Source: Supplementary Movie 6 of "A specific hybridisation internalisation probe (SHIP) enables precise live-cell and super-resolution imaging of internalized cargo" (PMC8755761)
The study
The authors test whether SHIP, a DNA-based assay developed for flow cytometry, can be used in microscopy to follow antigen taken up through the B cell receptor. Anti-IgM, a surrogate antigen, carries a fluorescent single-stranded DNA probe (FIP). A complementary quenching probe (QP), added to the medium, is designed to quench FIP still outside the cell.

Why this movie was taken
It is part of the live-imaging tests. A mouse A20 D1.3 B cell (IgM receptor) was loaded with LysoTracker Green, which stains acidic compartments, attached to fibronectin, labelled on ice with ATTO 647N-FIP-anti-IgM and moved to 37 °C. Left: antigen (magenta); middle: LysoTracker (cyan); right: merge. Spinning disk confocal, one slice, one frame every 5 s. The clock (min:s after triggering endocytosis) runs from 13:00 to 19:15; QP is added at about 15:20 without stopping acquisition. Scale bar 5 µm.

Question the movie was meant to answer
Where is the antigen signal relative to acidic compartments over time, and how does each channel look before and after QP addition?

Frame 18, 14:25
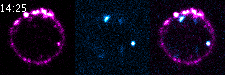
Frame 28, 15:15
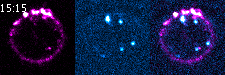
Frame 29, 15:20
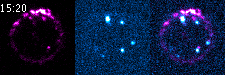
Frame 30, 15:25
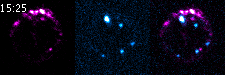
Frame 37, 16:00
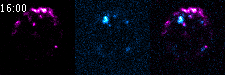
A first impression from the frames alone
Neighbouring dense antigen clusters differ sharply in QP access. Seen: at 15:15 the round cluster is as saturated on display as the main cap and brighter than the flank cluster. At 15:20 it has lost most of its FIP signal, while the cap and the weaker flank cluster stay bright and fade only slowly to 16:00. Established: QP should silence FIP it can reach. Inference: brightness or packing alone does not predict resistance, because a very bright cluster quenched at once. The surviving clusters may hold antigen in closed or narrow-necked pits, folds or subcortical endosomes, while the round cluster was open to the medium. This would make the speed of quenching a local readout of how exposed each cluster is. Display saturation hides the true starting amounts, and the round cluster could also have moved in the same 5 s.

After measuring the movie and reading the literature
One bright antigen cluster quenched before its neighbours
In one B cell, one very bright surface antigen cluster lost most of its signal in the first 5 s after a quencher arrived while all four neighbouring patches measured kept more, but with no second label on that cell it is untested whether this reflects membrane access, uneven quencher arrival or loss of the cluster itself.

What is untested comes first: this cell carries no unquenchable label, so the pixels show unequal loss, not its cause. The count is one round cluster in one cell.

A B cell binding antigen gathers it into a cap, and some enters vesicles beneath the membrane. The quencher should silence only antigen it reaches. The reader saw one round, bright cluster go dark at once while neighbours did not. That is there. Steady for 28 frames, it fell to 0.38 in one 5 s step and about 0.2 within 25 s. All four neighbouring patches kept more: flank 0.68, cap 0.58 to 0.94. Clipping hides the starting brightness of round cluster and cap, so that ratio is not measurable. It can only hide loss, and the flank is barely clipped, so round truly lost more than flank.

Round's first step matches the lower ring of the cell (median 0.39, range 0.23-0.52), so round looks like exposed membrane and the slow patches need explaining. Vesicles under the membrane, which the authors say quenching unveils, or folds that admit quencher slowly, would fit; neither was seen.

Two measurements go against a simple access reading. Dim, unclipped stretches in the upper half of the cell also lag (0.60 to 1.00 at frame 29), so delay is not special to dense clusters and the quencher may have arrived unevenly. And round settles at about 0.16 against 0.07 for the lower ring. Loss of the cluster on pipetting also remains possible: nothing displaced appears and a residue stays centred, but focus constancy is not proven, since some acidic puncta brightened.

Two movies carry the reference label, and uneven quenching repeats in 2 of 2. In Movie 1 the dense cap kept 0.44, 0.21 and 0.19 in three frames against 0.10, 0.03 and 0.02 on ring, reference at 1.06-1.28; clipping inflates the cap values. A second dense patch there kept 0.20, 0.09, 0.09. In Movie 2 one dense patch faded to 0.03 while another held about 0.13, but the latter's reference fell to 0.31, so it moved or changed. The sharp one-frame contrast repeats in 0 of 2. Reference brightness did not predict residual signal, a weak null.

The paper states the outside/inside contrast and Fig. 3 shows uneven residues, without cluster comparison. Fig. S4B, of this experiment, could not be displayed and stays unseen. Sorting open from closed compartments by probe access is known in macrophages. What is left as new is per-cluster loss in one cell. A second dye with unclipped per-cluster curves would decide.

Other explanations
1. Uneven QP arrival or local depletion (about 25% as main cause). For: dim, unclipped upper-half sectors also lag (0 deg: 1.00, 0.61, 0.30, 0.14 over frames 29, 30, 31, 33-35) while the lower ring falls together. Against: round lies between lagging flank and cap yet falls early, so a smooth gradient does not order them.
2. Physical loss or z-shift of the round cluster on pipetting (about 20%). For: one-frame event; no reference dye; fitted amplitudes (about 900 to 128) allow more loss than on ring, though fits were poor. Against: stable for 28 frames, no new object, centred residue fading further, ring falling in the same frame. LysoTracker patch nearly constant (17,888 to 17,140), but lower puncta rose (4651 to 6971), so focus constancy is not proven.
3. Clipping makes the cap look resistant (about 5% as main cause, certain contributor). Against: flank, nearly unclipped, retains 0.68.
4. Bleaching or gain change: argued against by flat pre-QP traces and unequal loss.
5. New internalisation or out-of-plane supply setting late plateaus: cannot tell from one slice.

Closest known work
Nearest, opened: PMC8755761 (source). Same assay; quenched = outside, remaining = inside. Left as new: only per-cluster differences in loss within one cell.
PMC3342280 (opened, passages): macrophage virus compartments differ in access to antibody, ferritin and 3 kDa dextran; 31 of 329 ferritin-positive. Same idea, different cell and cargo, fixed endpoints.
PMC3726685 (abstract opening only): sequestered compartments with transient surface connections.
PMC8419706 (abstract only; reading refused by the call limit): clathrin- and endophilin A2-dependent BCR antigen uptake.
Seven searches in an open subset found no single-cluster quencher kinetics in B cells; weak evidence of absence.

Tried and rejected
In-slice movement of the round cluster (no displaced object; loss out of slice remains open). Bleaching (flat traces). Specially fast quenching of round: its first step is inside the lower-ring range. Censored Gaussian fits: poor residuals, unstable after quenching. Torch failed; redone in scipy. 'Ring on all sides falls together', in my first version, was wrong: it holds for the lower arc only. Movie 1's two cap tracks converged to nearly one position, so they count once; values after three frames lose AF488. Cyan haze at 15:15-15:20 (background 34-38 to 114-123) is field-wide and does not explain a magenta loss.

